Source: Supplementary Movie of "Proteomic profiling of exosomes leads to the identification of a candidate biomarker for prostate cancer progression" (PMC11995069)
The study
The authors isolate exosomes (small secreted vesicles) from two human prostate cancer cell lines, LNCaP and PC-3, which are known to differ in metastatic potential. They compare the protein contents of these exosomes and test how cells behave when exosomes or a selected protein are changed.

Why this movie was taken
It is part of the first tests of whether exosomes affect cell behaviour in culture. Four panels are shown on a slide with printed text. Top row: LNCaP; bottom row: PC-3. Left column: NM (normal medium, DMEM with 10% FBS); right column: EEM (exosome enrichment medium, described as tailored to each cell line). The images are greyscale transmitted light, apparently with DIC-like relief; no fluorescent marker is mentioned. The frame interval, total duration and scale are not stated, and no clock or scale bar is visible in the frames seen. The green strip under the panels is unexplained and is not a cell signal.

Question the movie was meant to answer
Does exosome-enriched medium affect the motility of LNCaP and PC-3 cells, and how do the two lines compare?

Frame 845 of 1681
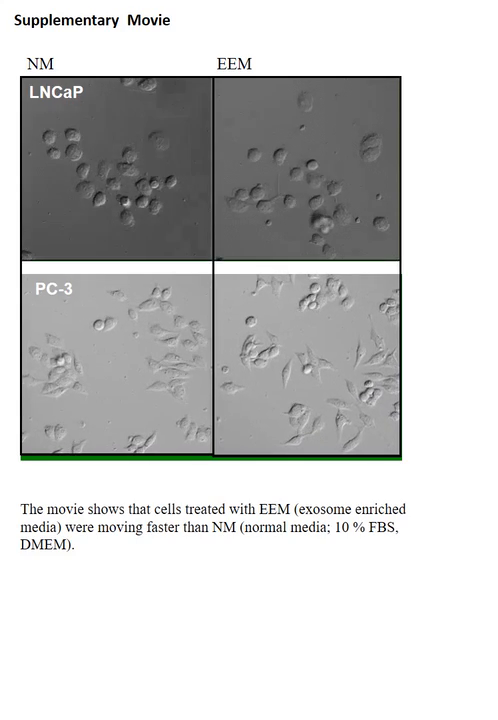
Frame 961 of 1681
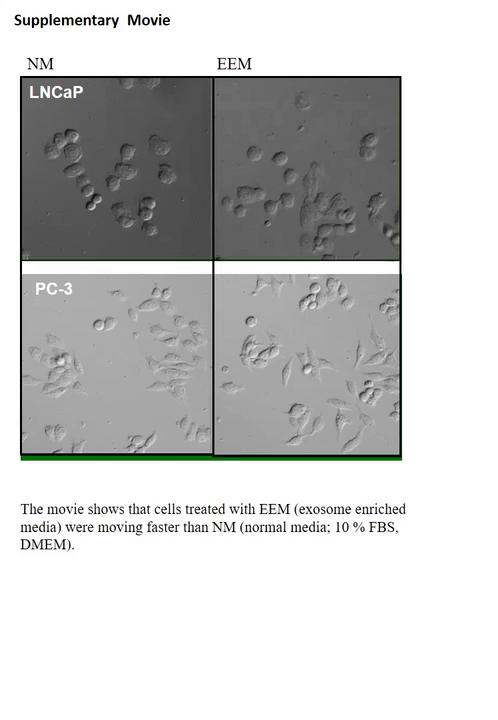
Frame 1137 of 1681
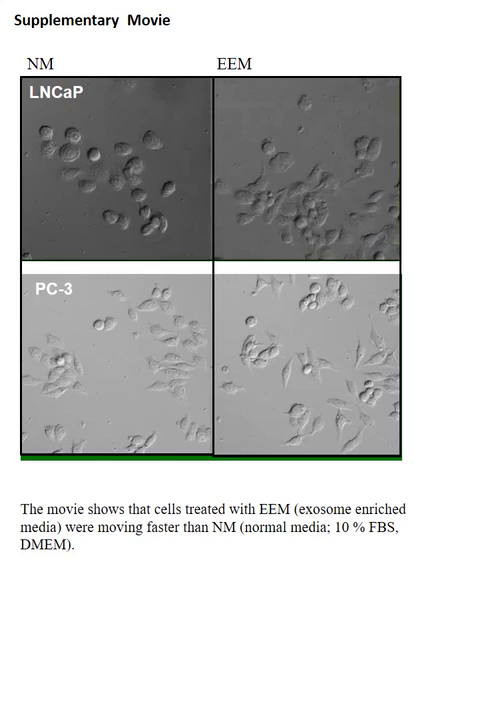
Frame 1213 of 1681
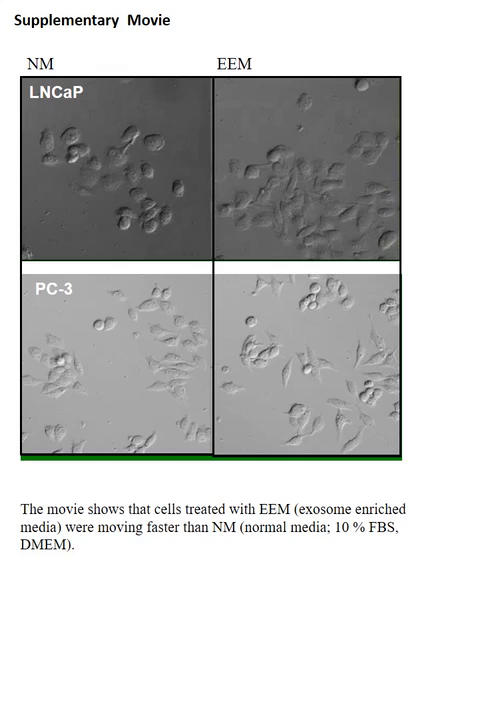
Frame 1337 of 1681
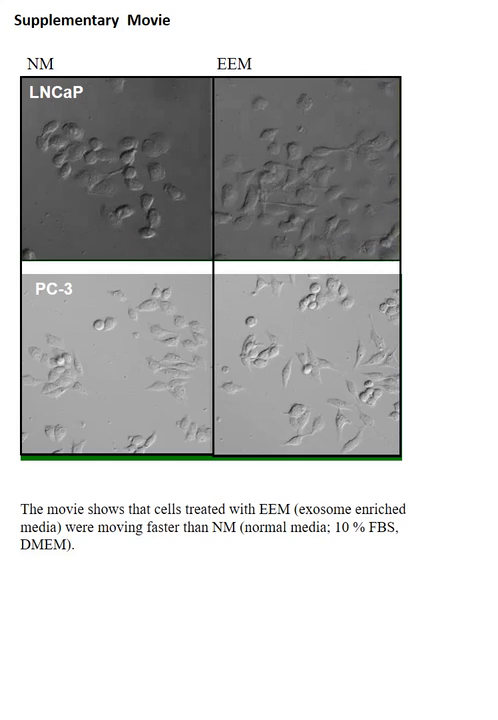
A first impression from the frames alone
A long-immobile isolated cell starts moving soon after a neighbour's process attaches. Seen: this cell hardly shifts for over 750 frames while the group below remodels constantly. By 1629 a spindle-shaped neighbour links to it. It then moves about half its diameter by 1657, and elongates, trails a fibre and joins the group by 1681. Inference: contact may switch on polarity or release a stalled adhesion, or the neighbour may simply tow it. The trailing fibre and the cell's own elongation lean slightly toward active crawling, but towing can also leave a stretched rear. The cell sat in EEM throughout, so bathing in this medium was not sufficient to mobilise it. It is one cell, and coincidence is possible.

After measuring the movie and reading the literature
Motionless cell moves after contact, probably dragged
One lone cancer cell that had stayed put moved only after a passing cell attached to it; its interior had been almost unchanging, and four nearby specks of debris also moved only when touched, so it was more likely pulled than switched on, though one event without a viability test cannot settle this.

First, the limits. This is one event in one cell. No viability marker, force measurement or repeat exists, and the test of simple towing came out partly against it.

The sequence itself is real. In the LNCaP exosome-medium panel, which starts playing near frame 841, a lone cell stays within about 4 px for some 750 frames. A roaming cell comes alongside at 1597-1609, turns, and by 1615 is joined to it by a link. Sustained motion begins at 1633 and reaches 11 px, half a diameter, by 1657. A static speck does not move over 1615-1639. A second cell touches from below at about 1642-1651, so later motion cannot be credited to the first neighbour alone.

Was the cell pulled or woken? Two findings favour pulling. Its interior is unusually constant: 60-frame texture correlation has a median of 0.92, against at most 0.69 in 19 tracked windows of other cells, though only one of those was nearly stationary. And 4 of 4 small round bodies in the panel stayed put until a cell touched them; 3 were tracked moving with a cell and 1 was seen displaced. So 'still for long, moving after contact' does not require motility in the object moved. No protrusion was seen on the cell beforehand.

Other findings count against it. The neighbour drew away over 1615-1624 while the target stayed still; when the target finally moved, the neighbour was stationary and the target closed on it, 33.2 to 30.4 px. A shortening tether or an adhesion giving way could do this, and so could crawling. The interior also changes slowly: correlation over 360-510 frames is 0.72-0.70, lower than a small body's 0.90-0.84 over 360-450 frames. The cell later elongates and leaves a fibre.

I therefore lower passive displacement of an arrested, possibly dead cell from 80% to 60%; a live cell pulled is 20%, contact-triggered crawling 15%. What is seen is contact, then motion. Death, pulling and signalling are all inferred. The claim that medium alone did not mobilise the cell is true but says little if the cell was not viable.

The source paper's text, Figure 1 and the supplementary text read report average speeds and no such event. The nearest opened paper shows astrocyte processes dragging dead cells (PMC3312890); epithelial arms push apoptotic cells (PMC13522565), and fibroblast contact can switch on cancer cell motility (PMC4546468). What is left as new is one LNCaP instance of undetermined cause.

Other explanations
1) Live but poorly motile cell, pulled (about 20%). For: slow long-lag texture change, early texture change, stretched rear. Against: 60-frame texture steadier than the one slow live cell available (0.92 v 0.69).
2) Contact activates the cell's own crawling (about 15%). For: 18-frame delay, motion toward a stationary neighbour, elongation, fibre. Against: no protrusion seen first, second cell in contact during later motion, 1 event.
3) Coincidental self-start (about 4%). Against: no comparable shift in ~750 frames; onset within ~20 frames of the only contact seen.
4) Drift, focus or codec artefact (about 1%). Against: a static speck stays at (337.2-337.3, 93.7-94.2) over 1615-1639; target frame residual 0.44-0.73 before 1567 against 0.01-0.08 in blank background.

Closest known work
Nearest: PMC3312890 (opened, passages): astrocyte processes adhere to dead cells and drag them toward the cell body in time-lapse. Same: process attaches, object moves. Differs: free-floating brain-cell corpses, TUNEL for death, engulfment. What is left as new: only that it may occur between LNCaP cells with an attached, apparently arrested cell, n = 1.
PMC13522565 (opened, passages): zebrafish epithelial arms push apoptotic cells, which need no motility of their own. Differs: pushing, in vivo.
PMC4546468 (opened, passages): fibroblast contact induces colorectal cancer cell elongation and motility (FGF-2/SRC/integrin); fibroblasts 'pull' cancer cells in 3D. Closest precedent for active reading. Differs: two cell types, counts and blockers.
PMC2927909 (not opened; abstract): contact inhibition of locomotion.

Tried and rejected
Motion before link: not found. Drift, focus, codec freeze: rejected. Simple tow by a retreating neighbour: not supported at onset, since the neighbour was stationary over 1624-1633. Link contrast along the line between the cells stayed weak and missed the link visible by eye: failed measure, not used. Live controls: first patch set contaminated by borders, NM windows partly off-cell, both discarded. A check patches are fixed in place, so cells that leave score low by leaving; a check follows cells to answer this, but several tracks hop between or lose cells (e.g. NM8; NM6 and NM10 converge), so its 19 windows are not 19 independent cells and only NM2 is a near-stationary match. Automatic area and aspect ratio not used. PC-3 isolated cells: looked at only, not counted.

